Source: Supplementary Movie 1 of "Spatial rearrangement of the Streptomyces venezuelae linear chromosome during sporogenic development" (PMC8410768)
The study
The authors examine how the linear chromosome of this filamentous, spore-forming bacterium is organised during development, and what the DNA-organising proteins SMC and HupS contribute, using chromosome contact mapping, DNA-binding assays and live microscopy.

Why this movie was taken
It is the wild-type reference (strain TM011) for matching movies of hupS, smc and double mutants. Hyphae grow from spores in a microfluidic plate at 30 °C, first in fresh MYM medium, then in spent medium for sporulation analysis. HupA-mCherry (apparently red) marks the nucleoids, i.e. the DNA; FtsZ-YPet (apparently green) marks the cell division protein FtsZ, which forms Z-rings. The dark blue background is probably the transmitted-light (DIC) channel; the colours are not stated. Single panel, 55 frames, one image every 10 min, so about 9 h. No clock is printed. The stated scale bar is 5 µm, but it is not evident in the frames supplied.

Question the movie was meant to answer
How do the DNA and FtsZ signals in wild-type hyphae change over time, and how are they arranged relative to each other?

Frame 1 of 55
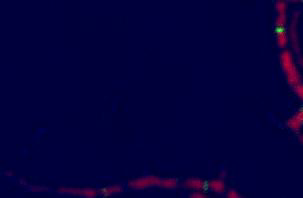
Streptomyces venezuelae grows as branching hyphae, long multigenomic tubes that extend at their tips, where DivIVA-directed wall synthesis is known to take place. Many copies of a linear chromosome share each compartment, and HupA-mCherry, a nucleoid-associated protein, shows where that DNA lies. FtsZ-YPet reports the tubulin-like protein that polymerises into Z-rings. In vegetative hyphae, occasional Z-rings build widely spaced cross-walls that leave the compartments connected in one filament. During sporulation, known from other work, FtsZ instead forms ladders of regularly spaced rings, while the chromosomes are compacted and segregated so that each spore receives one. The experiment asks how DNA compaction and ring assembly are coordinated in the wild type, as the baseline for strains lacking HupS or SMC.

The hyphae now appear vegetative. Their DNA forms long, uneven stretches broken by a few gaps, so the chromosomes are not yet resolved into spore-sized units. FtsZ is sparse: one hypha has a single strong band crossing it, probably a vegetative cross-wall site, and a few fainter bands lie elsewhere, several at narrow breaks or thinnings in the DNA. No ladder is present. HupA signal fades along one thin hyphal stretch, perhaps toward a tip or out of focus, and much open space remains for growth.

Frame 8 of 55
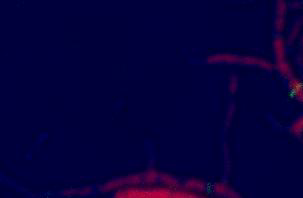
The mycelium is still in vegetative growth, spending these 70 minutes on branching rather than on sporulation. One lateral branch lengthens from the stub already present on the lower hypha. Another buds from the flank of the right-hand hypha, where FtsZ flickers briefly as it emerges, and then extends at a steady pace; a third begins at a bulge on the lower hypha. New tip-growth sites, probably set by DivIVA clusters, would drive this. Chromosomes follow the tips: HupA-mCherry fills the new branches but stops short of the faint cell outline ahead, as when ParA draws a chromosome to a new tip in S. coelicolor (PMC5157956).

Below the lower hypha, a broad, unsegmented HupA-rich body advances and becomes the brightest in the field while that hypha bows slightly away; it may be a swollen hypha.

FtsZ stays mostly at isolated sites in the older hyphae. The strong band loses about three quarters of its peak brightness within 10 minutes, then flickers as a faint line in the same DNA gap and is barely detectable now. Turnover or focus could explain this, so a finished cross-wall cannot be inferred. Beside the first branch, another ring persists, and FtsZ has gathered farther along the right-hand hypha.

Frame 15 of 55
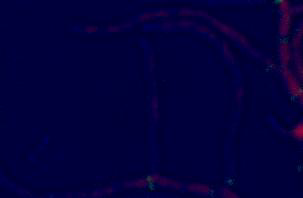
The mycelium is still extending vegetatively, but it has begun placing FtsZ at the bases of its new branches. All three branches lengthen throughout. The first bends alongside the branch from the right-hand hypha, and the youngest grows from a short stub almost to meet them. FtsZ-YPet appears faintly at the foot of the first branch about 30 minutes in, then peaks and dims; it strengthens later at the foot of the right-hand branch and also dims. Another band builds across the parent hypha where the youngest branch emerges. On the right-hand hypha FtsZ re-forms within 10 minutes in the gap it had almost left, so that site lasts while its FtsZ flickers. These are probably vegetative Z-rings, though septa are not resolved.

The HupA-rich body below the lower hypha brightens until its signal saturates, then vanishes between the last two frames while the hypha beside it stays in place. Lysis would fit such speed, though a shift out of the focal plane is possible.

The right-hand branch's DNA becomes unevenly segmented, yet most gaps carry no FtsZ, so a DNA gap alone does not seem to recruit a ring. HupA-mCherry dims in the branches, perhaps because DNA or HupA synthesis lags behind extension, although bleaching or focus could contribute. No sporulation ladder has formed.

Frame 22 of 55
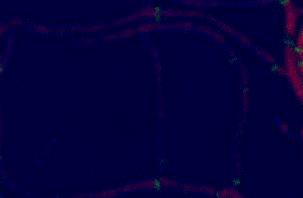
The mycelium is still vegetative, but it is now placing FtsZ within its branches as well as at their bases. Both long branches extend: the right-hand one reaches the field's edge, and the filament beside it lengthens. The youngest meets that neighbour, where focus hides whether it stops or continues.

At the foot of the right-hand branch, FtsZ-YPet builds into a compact band, stays bright for about 30 minutes, then weakens, so its earlier dimming did not mark the end of activity there. Partway along the first branch, a band appears beside a DNA stretch, sharpens by 50 minutes and within 10 minutes falls to a diffuse, faint signal at the same site, so FtsZ there is weakened and not yet abandoned. Late in the interval, scattered FtsZ precedes a band across the right-hand branch, probably filaments coalescing. The ring beside the youngest branch persists.

HupA-mCherry spans this newest band's site without a clear gap, so visible DNA clearance does not seem to be required first. The few scattered rings form no clear sporulation ladder.

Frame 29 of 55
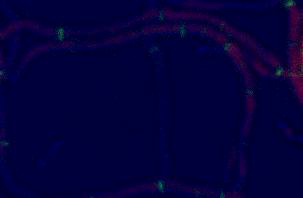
The mycelium is still vegetative, and its branches now show FtsZ condensing into rings at widely separated sites. At the bend of the first branch, scattered FtsZ gathers into a bright band within about 30 minutes, then dims. The right-hand branch's band peaks within 10 minutes and fades to a faint line that stays in place; FtsZ turnover, early constriction or focus could explain this, and no septum is resolved. Late in the interval a new band follows diffuse signal in each of these branches. The coalescence of filaments proposed earlier gains support. The ring beside the youngest branch and a faint one in the first persist, so ring lifetimes vary.

The first branch's tip extends and curves, and a new branch leaves the foot of the right-hand one, already carrying DNA. HupA brightens in the first branch, favouring DNA or HupA catching up with growth over simple bleaching. The youngest branch instead loses its visible HupA while its outline remains; DNA loss, falling HupA or defocus could explain this. There is still no sporulation ladder.

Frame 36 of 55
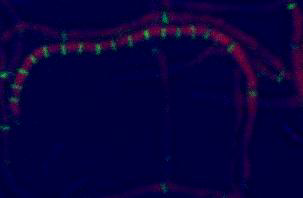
The first branch has committed to sporulation, while the other hyphae keep isolated vegetative rings. Faint, scattered FtsZ-YPet lies along it after 20 minutes. By 40 minutes much of its length carries a regular ladder, which sharpens into about 15 evenly spaced bands; those nearest the tip resolve last, and the long interval beside the bend holds only diffuse FtsZ. Such near-simultaneous assembly suggests a compartment-wide switch, probably the rise in FtsZ that WhiA, acting with WhiB, directly activates (PMC3781837), with SsgB and SepF positioning and anchoring the rings.

The DNA front advances steadily, then nearly stalls as the ladder appears. In other S. venezuelae hyphae, too, dispersed FtsZ rises first and clear rings coincide with growth arrest (PMC4852455). HupA-mCherry brightens strongly, suggesting denser DNA or more HupA, yet still bridges the rings, with shallow dips to about 80% of the level between them. Ring placement therefore precedes clear chromosome separation. The ladder ends at the older band at the bend, probably a compartment boundary; between it and the other old band nearer the branch's foot HupA also brightens, but no ladder forms.

HupA returns to part of the youngest branch, arguing against permanent DNA loss there.

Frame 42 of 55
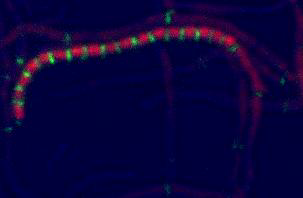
The sporulating branch is now packing its DNA into the spore-sized units laid out by the Z-rings. A late ring sharpens in the long interval beside the bend within 20 minutes, filling the one missing place and bringing the ladder to 16. These then keep their number and spacing, and the DNA front barely moves, so the division plan is fixed and growth has essentially stopped. Individual rings brighten and dim, partly through focus, but their width across the hypha hardly changes, so constriction is not yet visible. A fainter FtsZ spot caps the branch beyond its last DNA.

Between the rings HupA-mCherry about doubles, while at ring sites it falls from about 80% of that level to about 70% within 10 minutes and 60% by now. The nearly continuous DNA thus becomes notched into blocks alternating with FtsZ, although thinner signal still bridges the sites. Compaction by SMC and HupS, with ParAB-driven segregation, probably underlies this, but none of these proteins is labelled here.

Beyond the older band at the bend, HupA dims slightly and no ladder appears, strengthening the case for a compartment boundary there. Elsewhere FtsZ remains isolated, including a faint new patch in the lower right-hand filaments, so the other hyphae have not followed.

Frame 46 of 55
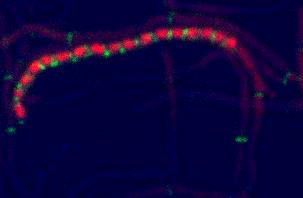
The sporulating branch is now resolving its DNA into separate prespore-sized units. The notches seen earlier deepen a little over these 40 minutes, and HupA-mCherry gathers into 17 blocks, one per interval between the bend band, the 16 rings and the FtsZ cap at the tip. The terminal block pulls clear of its neighbour, which is dimmer than the rest, while fainter signal still bridges some sites. Segregation thus follows the existing division plan, probably as closing septa and chromosome compaction clear DNA from the ring sites together.

Several FtsZ bands that spanned the hypha shrink to small spots, many on the inner side of the curve, while others dim. Constriction with early FtsZ disassembly would explain this, but tilted rings or a slight offset between channels could also contribute, and no septum is resolved. The blocks' slight zigzag may mark the first loosening between compartments.

In the lower right-hand filaments, the faint FtsZ patch condenses into a sharp, bright band while DNA there stays dim and elongated, so single-ring vegetative division continues beside sporulation.

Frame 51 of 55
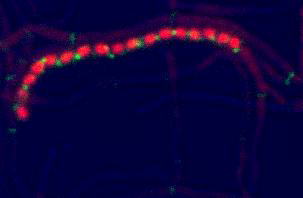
The sporulating branch is finishing chromosome segregation. Over these 50 minutes the HupA-mCherry blocks keep their number and order but go from elongated, partly bridged segments to rounder units, although some neighbours near the bend toward the tip still touch. This fits continued compaction as each prespore becomes its own compartment.

FtsZ mostly sits as compact spots at these gaps instead of full-width bands, supporting constriction over tilt alone; the band at the bend now narrows to a spot too, so this boundary ring behaves like the others. One wide gap midway along the chain carries almost no FtsZ, perhaps because its septum has closed and released the ring. The sites are not synchronous, since other spots stay bright. The block next to the terminal one remains dim, from either less DNA or focus.

In the lower right-hand filament, the solitary band shrinks to a spot within 10 minutes, fades to a thin line by 30 and is then almost gone, as expected for a vegetative ring completing its work. On one side of that site HupA brightens and then nearly vanishes in the last 10 minutes, while DNA on the other side stays. Such a sudden, one-sided loss suggests lysis of a compartment sealed by a new cross-wall, though that stretch could have left focus.

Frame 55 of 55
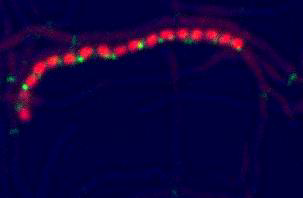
The sporulating branch keeps its division plan while individual septation sites finish at different times. The 17 HupA-mCherry blocks hold their number and order and become slightly more distinct, so most segregation was already done. FtsZ stays weak at a few mid-chain sites, which fits ring release as septa close. Elsewhere its spots flicker: one toward the bend end fades within 20 minutes and partly returns, and a bright mid-chain spot rises and falls without a lasting change, so single dimmings here do not mark a closed septum. The spot behind the dim block near the tip becomes brighter and more compact. Focus may contribute to these changes. That block stays dim while the blocks on both sides are brighter, so defocus alone explains it less well.

In the lower right-hand filament, HupA has not returned on the side of the ring site that lost it, while DNA on the other side remains, favouring compartment loss over a brief focus change.

No spores detach, and any later wall thickening lies beyond these markers. Neighbouring hyphae retain isolated FtsZ and dim, elongated DNA. Overall, this wild-type branch builds an FtsZ ladder over nearly continuous DNA, compacts the DNA between rings, then loses FtsZ at some sites. HupA cannot confirm one chromosome per prespore.

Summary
Streptomyces venezuelae uses FtsZ in two ways: isolated rings that probably form vegetative cross-walls, and a ladder that divides a whole hyphal compartment into prespores. For about the first 4.5 h the mycelium extends and branches, with elongated DNA and flickering but lasting FtsZ at scattered sites, including branch bases. At about 5 h, diffuse FtsZ appears along one branch. It resolves into a ladder by about 5 h 20 min, as extension nearly stops, and by about 6 h 20 min holds 16 regularly spaced rings between a band at the bend and an FtsZ cap at the tip. HupA between the rings rises more than fourfold from 5 h 20 min to 7 h 30 min. At ring sites it dips to about 80% of that level by 5 h 50 min and 60% by 6 h 50 min, and by 7 h 30 min 17 blocks stand between the FtsZ sites as many bands shrink to spots. At 9 h the 17 blocks remain, with FtsZ weak at some sites. Ring constriction and chromosome compaction, probably aided by SMC, HupS and ParAB, would explain this order. Neighbouring hyphae form no ladder.

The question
In this wild-type branch, FtsZ changes from sparse rings to a regular ladder laid over nearly continuous DNA (frames 31–36). The DNA brightens and begins to notch at the rings as they sharpen (frames 36–42), then splits into units alternating with FtsZ (frames 42–46). Finally the units round up while FtsZ becomes compact spots at the gaps and weakens at some sites (frames 46–55). Ring placement therefore precedes clear DNA separation by tens of minutes, although brightening and the first notching overlap with ring maturation. The order of diffuse FtsZ, growth arrest and clear rings matches other S. venezuelae hyphae (PMC4852455).

The movie answers the descriptive question clearly for this one branch, but only partly for wild-type hyphae in general. Septum closure and chromosome number per block are not resolved, and the contributions of HupS and SMC need the mutant movies.

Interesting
1. Two HupA-bright stretches disappear almost entirely within 10 minutes: a broad body below the lower hypha (frames 14–15), and one side of a filament just after its single ring fades (frames 50–51), where DNA beyond the ring site remains. Both brighten first. In the matching hupS movie a hypha also brightens, then loses HupA within about 20 minutes while its outline stays visible. Lysis limited by a cross-wall would fit. Confidence is moderate for the loss, low for its cause; a membrane dye, a viability dye and z-stacks would test it.

2. Beyond the bend band, HupA brightens with the ladder, then declines without forming blocks, while the bend band itself narrows to a spot. DNA may move across the boundary before it closes, or HupA may fall in a non-sporulating compartment; bleaching or focus could add to the decline. Labelled chromosomal loci and photobleaching across the boundary, with and without the DNA translocase FtsK, would test this.

3. The block next to the terminal one stays at roughly 60–75% of the average block from about 6 h onward, while the terminal block is brighter, suggesting unequal DNA or HupA content. Confidence is low, since focus may contribute. Z-stacks with a DNA stain and origin and terminus labels, followed by spore germination, would show whether that prespore lacks a full chromosome.

